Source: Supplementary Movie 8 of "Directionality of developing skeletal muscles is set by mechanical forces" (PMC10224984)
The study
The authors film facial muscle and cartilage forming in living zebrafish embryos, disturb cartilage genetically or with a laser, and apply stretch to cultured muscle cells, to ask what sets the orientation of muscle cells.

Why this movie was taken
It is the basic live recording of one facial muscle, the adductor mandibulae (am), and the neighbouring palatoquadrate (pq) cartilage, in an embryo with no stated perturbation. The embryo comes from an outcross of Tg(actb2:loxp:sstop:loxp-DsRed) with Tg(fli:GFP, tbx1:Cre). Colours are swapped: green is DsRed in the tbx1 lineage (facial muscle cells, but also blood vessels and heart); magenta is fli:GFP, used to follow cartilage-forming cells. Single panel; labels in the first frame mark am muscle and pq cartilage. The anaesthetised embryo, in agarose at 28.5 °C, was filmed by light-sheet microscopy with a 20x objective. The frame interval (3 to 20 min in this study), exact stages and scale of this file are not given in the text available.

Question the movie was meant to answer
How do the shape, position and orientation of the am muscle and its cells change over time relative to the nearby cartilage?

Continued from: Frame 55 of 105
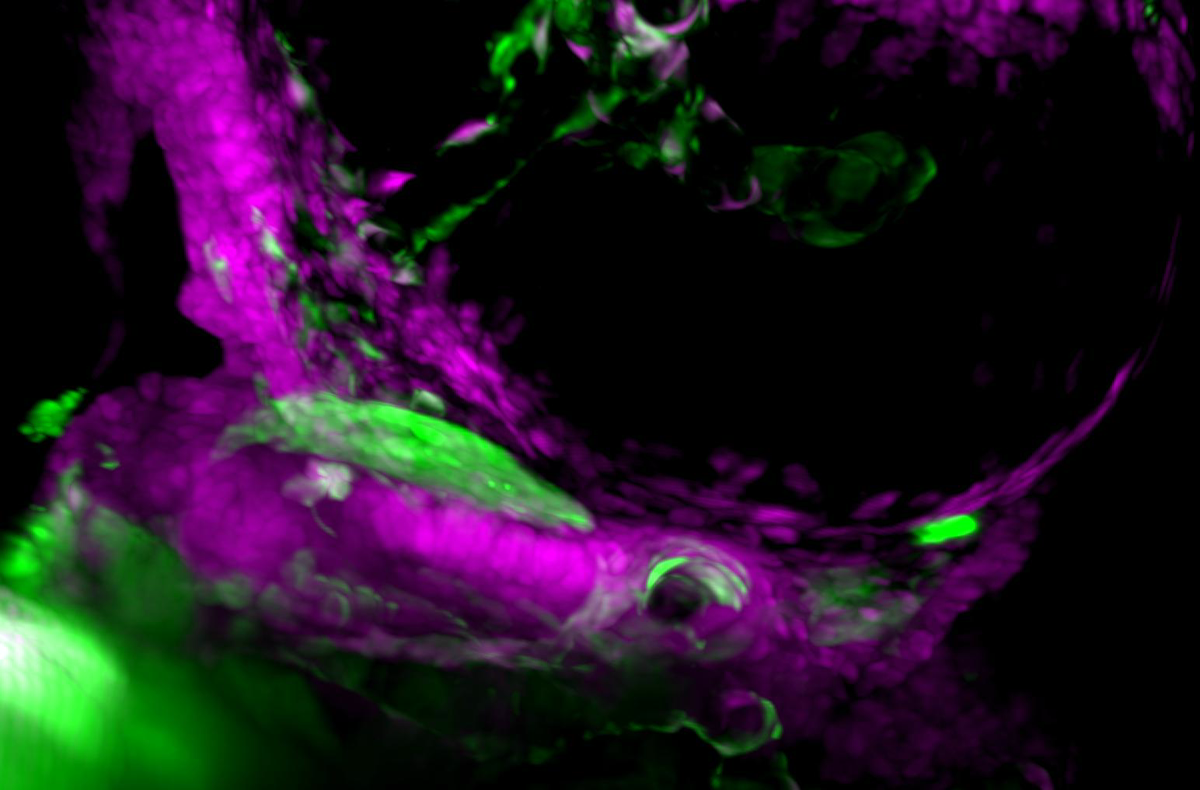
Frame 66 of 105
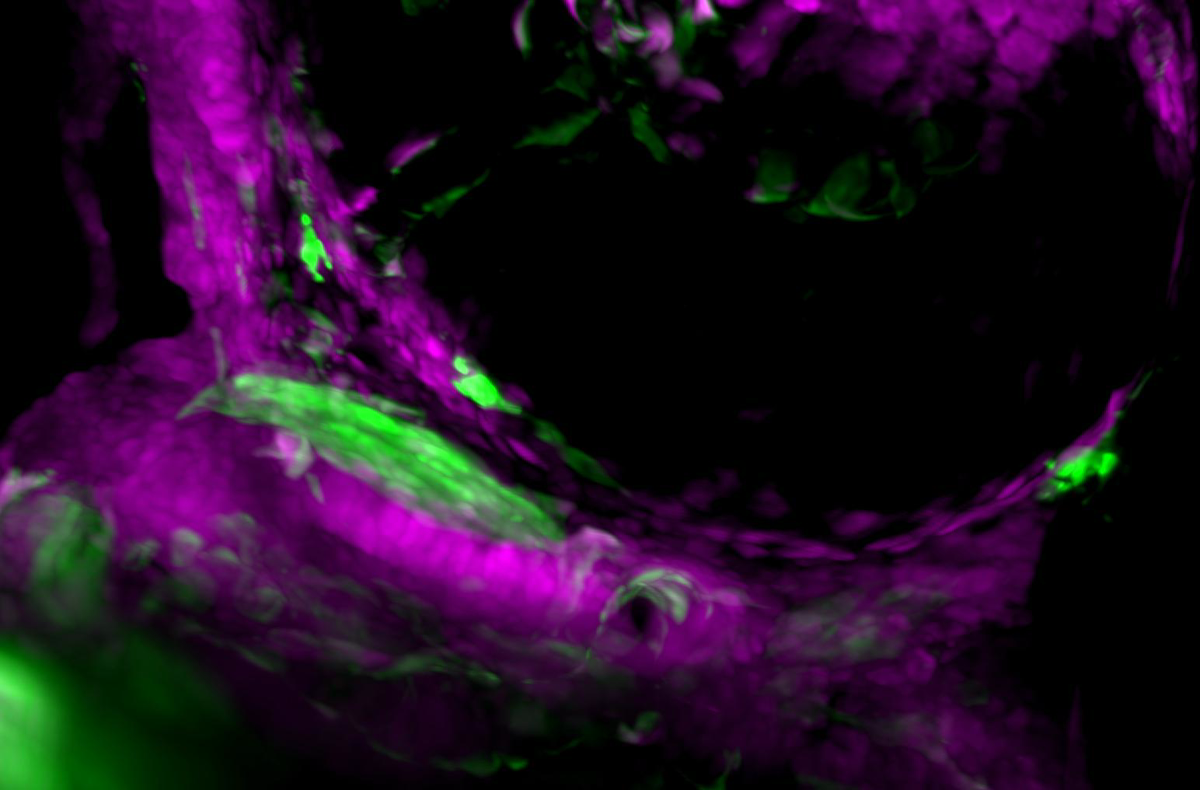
The adductor mandibulae is resolving into discrete fibres. The mottled sheet of DsRed signal becomes several long, bright, nearly parallel bands that run most of its length, while the muscle grows slightly longer and keeps its depth. This fits precursors that have elongated and bundled, perhaps fusing, although nuclei and membranes are not visible to confirm it. The dimmer rear tail persists as a curved, pointed tip.

The palatoquadrate keeps its cross-striping, and the striped stretch extends a little farther toward the muscle's rear. Its distance from the cell at its rear to the ringed vessel at its front hardly grows, so muscle order advances more visibly than cartilage length. Both tilt further and remain nearly parallel, again suggesting rotation of the whole arch.

The stub left on the muscle's rear corner lengthens again as a thin DsRed process, then holds, which suggests a live cell attached there, possibly of a neighbouring muscle. The DsRed mass near the heart gains distinct streaks across its whole depth, so it is probably a second-arch muscle organising. On the cartilage, the double-labelled cell briefly brightens at one rounded lobe, then dims, so it may be a small group of cells.

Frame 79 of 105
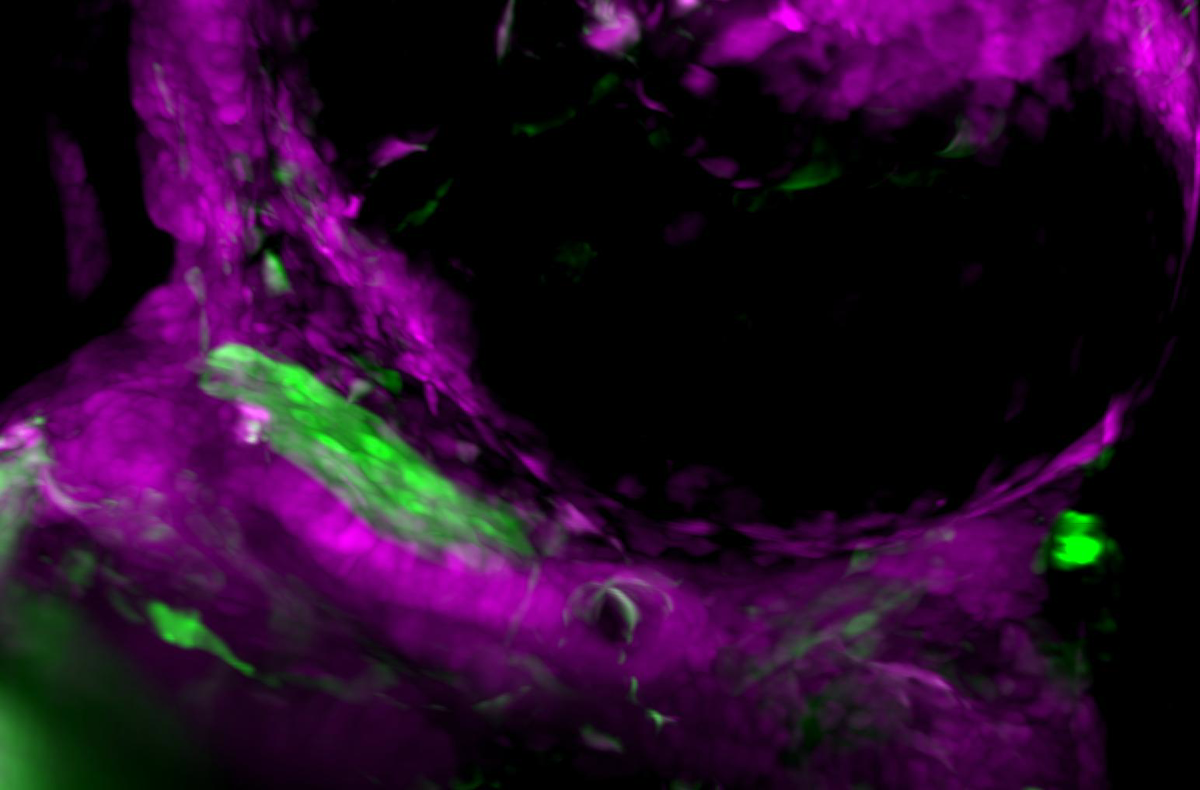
The adductor mandibulae is now thickening rather than lengthening. Its body becomes about a tenth deeper while end-to-end length barely changes, and the rear tail hooks, shortens and is lost into a blunt end. Rear cells have probably been drawn in or have settled on an attachment, though tendon cells are not marked. Its fibres still run lengthwise, but the bright bands now look shorter and patchier, perhaps because new cells add alongside older fibres or because the muscle rolls and shows a broader face.

The palatoquadrate begins to bend. Its striped rear stretch, beside the muscle, now slopes at about 40 degrees while the front stretch stays near 15, and stripes extend farther up alongside the muscle, so the cartilage lengthens a little as it curves. Rotation of the whole arch cannot by itself make one rod slope at two angles. The muscle's slope, about 35 degrees, is closer to that of the rear stretch.

The double-labelled cell at the cartilage's rear rounds into bright granules, suggesting a cell that is dying, engulfing debris or withdrawing its processes. The thin process above the muscle persists at its rear corner. Near the front of the jaw, oblique DsRed streaks sharpen, probably another muscle aligning. Probable macrophages still come and go within a few frames.

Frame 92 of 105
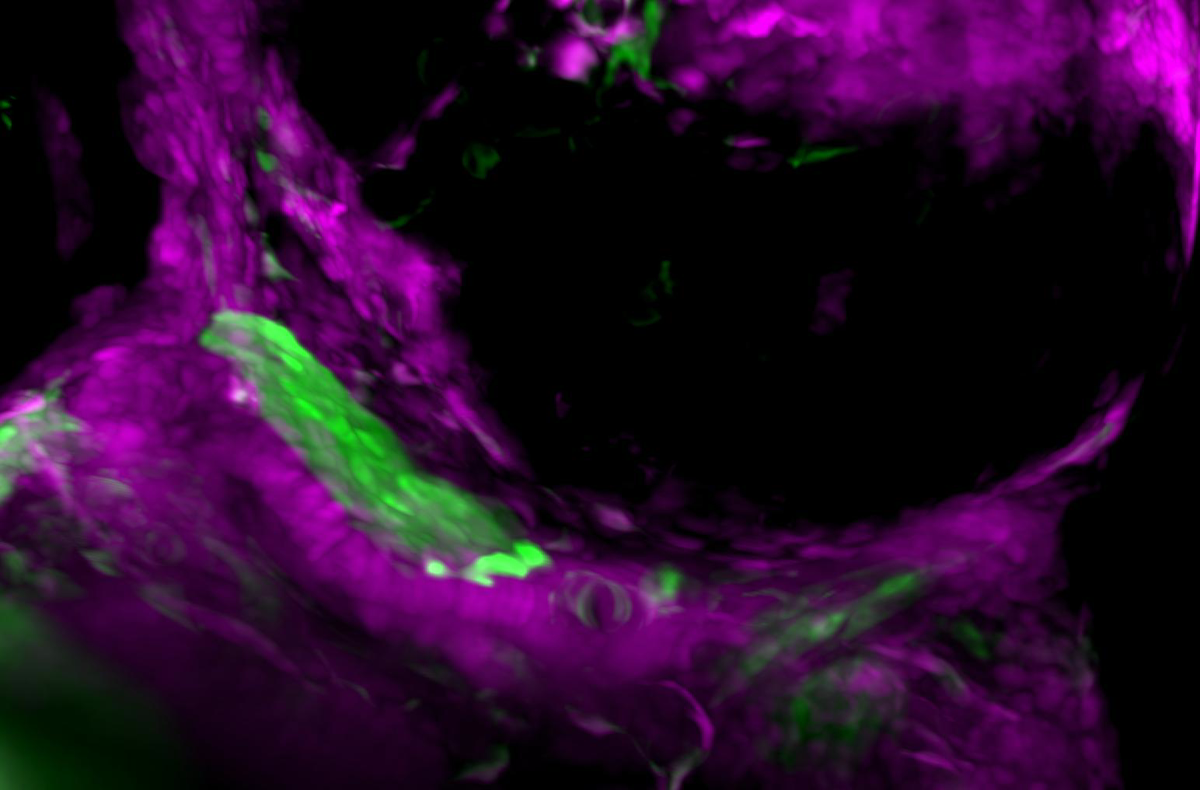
The adductor mandibulae is lengthening slightly again, by about a twentieth, and steepening, mostly because its rear rises while its front end stays near the ringed vessel. Its depth changes little, so the earlier thickening has slowed. Short DsRed streaks still run lengthwise, suggesting fibres packed in parallel, though fusion remains unseen.

The palatoquadrate's cross-striping becomes clearest alongside the muscle, consistent with flattened chondrocytes stacked across the rod. The rear stretch of the rod steepens further, to more than 50 degrees, while the front stretch stays nearly flat, so the bend deepens; the cartilage may be growing unevenly or be pulled into a curve. The muscle follows its adjoining rear stretch but slopes less, as if it spanned the bend like a bowstring, although no force is reported here and cause remains open.

The bright, lobed DsRed cell now at the muscle's front end is absent one moment earlier, so it is probably a passing macrophage, not a new fibre. The granular, double-labelled body at the cartilage's rear is smaller in DsRed but still there. Near the front of the jaw, oblique DsRed streaks brighten into a long bundle, supporting another muscle aligning.

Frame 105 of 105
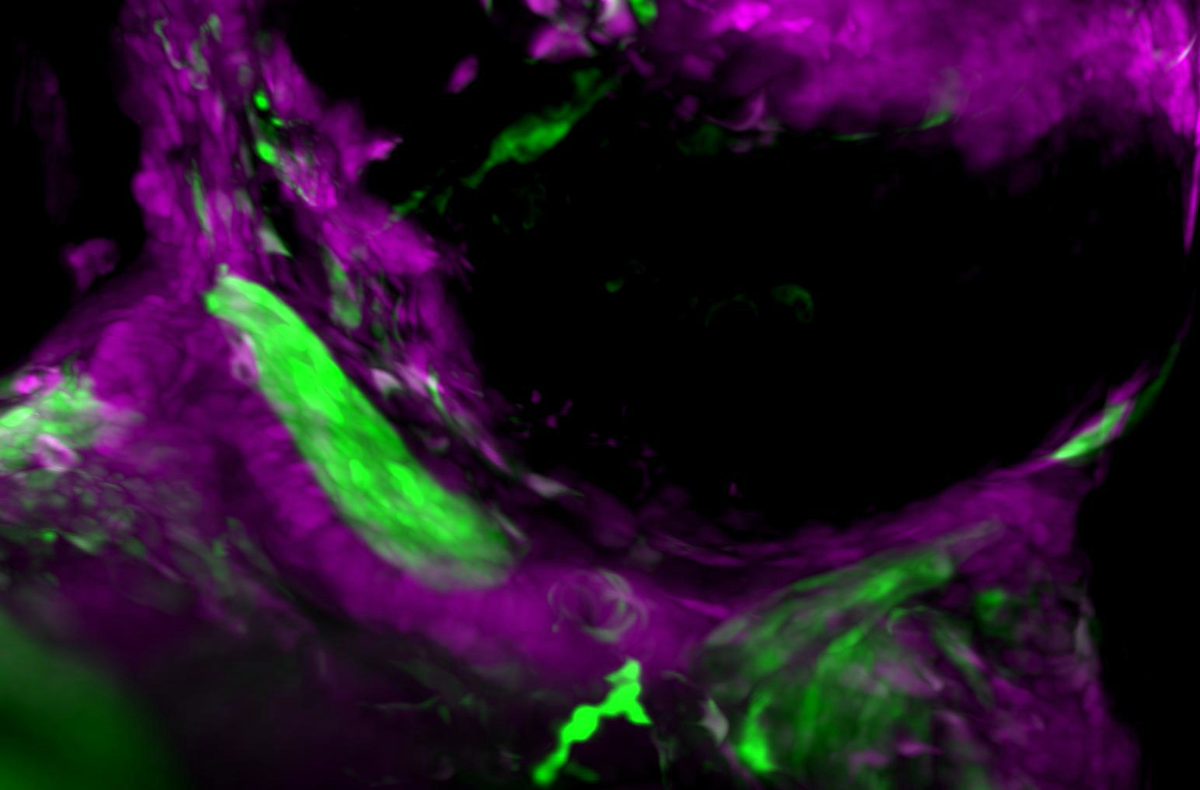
The adductor mandibulae ends the recording as a compact spindle of lengthwise DsRed streaks, slightly longer and steeper than before. Its rear again rises more than its front moves. DsRed is brighter overall, but it fluctuates between neighbouring time points, so stronger expression is uncertain.

The palatoquadrate keeps its cross-striping and its bend, with the rear stretch steepening to about 60 degrees beside the muscle while the front stretch stays flatter. Stacked cells now line almost the whole underside of the muscle, up to near its rear end, so the cartilage has extended in that direction. The muscle, at about 50 degrees, follows the adjoining cartilage without being strictly parallel to it, as cartilage-derived strain would predict, but shared head growth predicts it too.

Near the front of the jaw, DsRed streaks strengthen and fan into several bundles, probably ventral jaw muscles organising later than the adductor; in other work these make myosin about nine hours after it (PMC2270811). Bright cells appear, branch and vanish around the arch within a few frames, fitting macrophages. The double-labelled body at the cartilage's rear persists as a small ring, which fits a small vessel or a vacuolated cell better than cleared debris.

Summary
The adductor mandibulae, a jaw-closing muscle of tbx1-lineage (DsRed) cells, takes shape against the fli:GFP-followed palatoquadrate. With no frame interval given, times are frame numbers. Frames 1–19 are one held image of a short, blunt wedge beside cartilage without visible stacks. By frame 32 the muscle has extended rearward and carries faint lengthwise streaks. From about frame 44 cartilage cells begin to lie across the rod, and by frame 50 clear cross-striping suggests chondrocytes stacking. A strand joining the muscle's rear to deeper DsRed tissue thins and lets go at about frames 50–53; that tissue then becomes streaked, probably as a second-arch muscle. By frame 66 parallel bands run most of the muscle's length, probably elongated cells or early fibres; fusion cannot be seen. The muscle is then roughly two and a half times its initial apparent length. Afterwards it thickens and steepens more than it lengthens, ending at about 2.8 times, with a narrow rear and a blunter front. In other work, the palatoquadrate lengthens as its cells intercalate into stacks (PMC4207671); here neither tension nor attachment is reported.

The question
The movie answers the descriptive question partly. Frames 1, 32, 50 and 66 show the muscle changing from wedge to long, streaked spindle while staying on the same side of the palatoquadrate. Its long axis turns by roughly 65 degrees overall, about 50 of them after frame 25. At frame 25 internal streaks lie some 35 degrees off the outline's axis; by frame 38 the two agree, so early on the outline comes into line with its cells. From frame 50 the muscle follows the adjoining cartilage, within about 10 degrees, and both steepen. From frame 50 to 105 the muscle lengthens by about a third, while the cartilage span between two landmarks grows by about a fifth in a straight line, and more along its curve. Individual cells cannot be tracked, and head rotation contributes to the tilt. Alignment and cartilage ordering appear together, so without perturbation the movie cannot show which orients which.

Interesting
1. The palatoquadrate bends: from about frame 79 its rear stretch is steeper than its front, and by frame 105 it slopes at about 60 degrees, which rigid rotation alone cannot produce. Uneven chondrocyte growth or muscle pull could bend it, though tilt in depth could contribute. Moderately sure; track chondrocytes in 3D, with and without muscle or its contraction.

2. DsRed bundles fan out near the front of the jaw from about frame 79, where only unordered patches lay at frames 32–50, after the adductor has organised. This matches other work, in which the adductor makes myosin at about 53 hours and the other first-arch muscles at about 62 (PMC2270811). Muscles may order in sequence as their neighbouring cartilages mature. Fairly sure of the delay, less of muscle identity; image with a muscle reporter and ablate the local cartilage.

3. Bright, branched DsRed cells come and go within a few frames, one below the cartilage at frame 105. They are probably macrophages, perhaps labelled through tbx1-lineage blood or vessel precursors, and might clear debris or influence muscle. A different, resident cell at the cartilage's rear carries both labels and may be vascular. Sure of motility, unsure of identity and role; combine with an mpeg1 reporter, then deplete macrophages and measure fibre alignment.

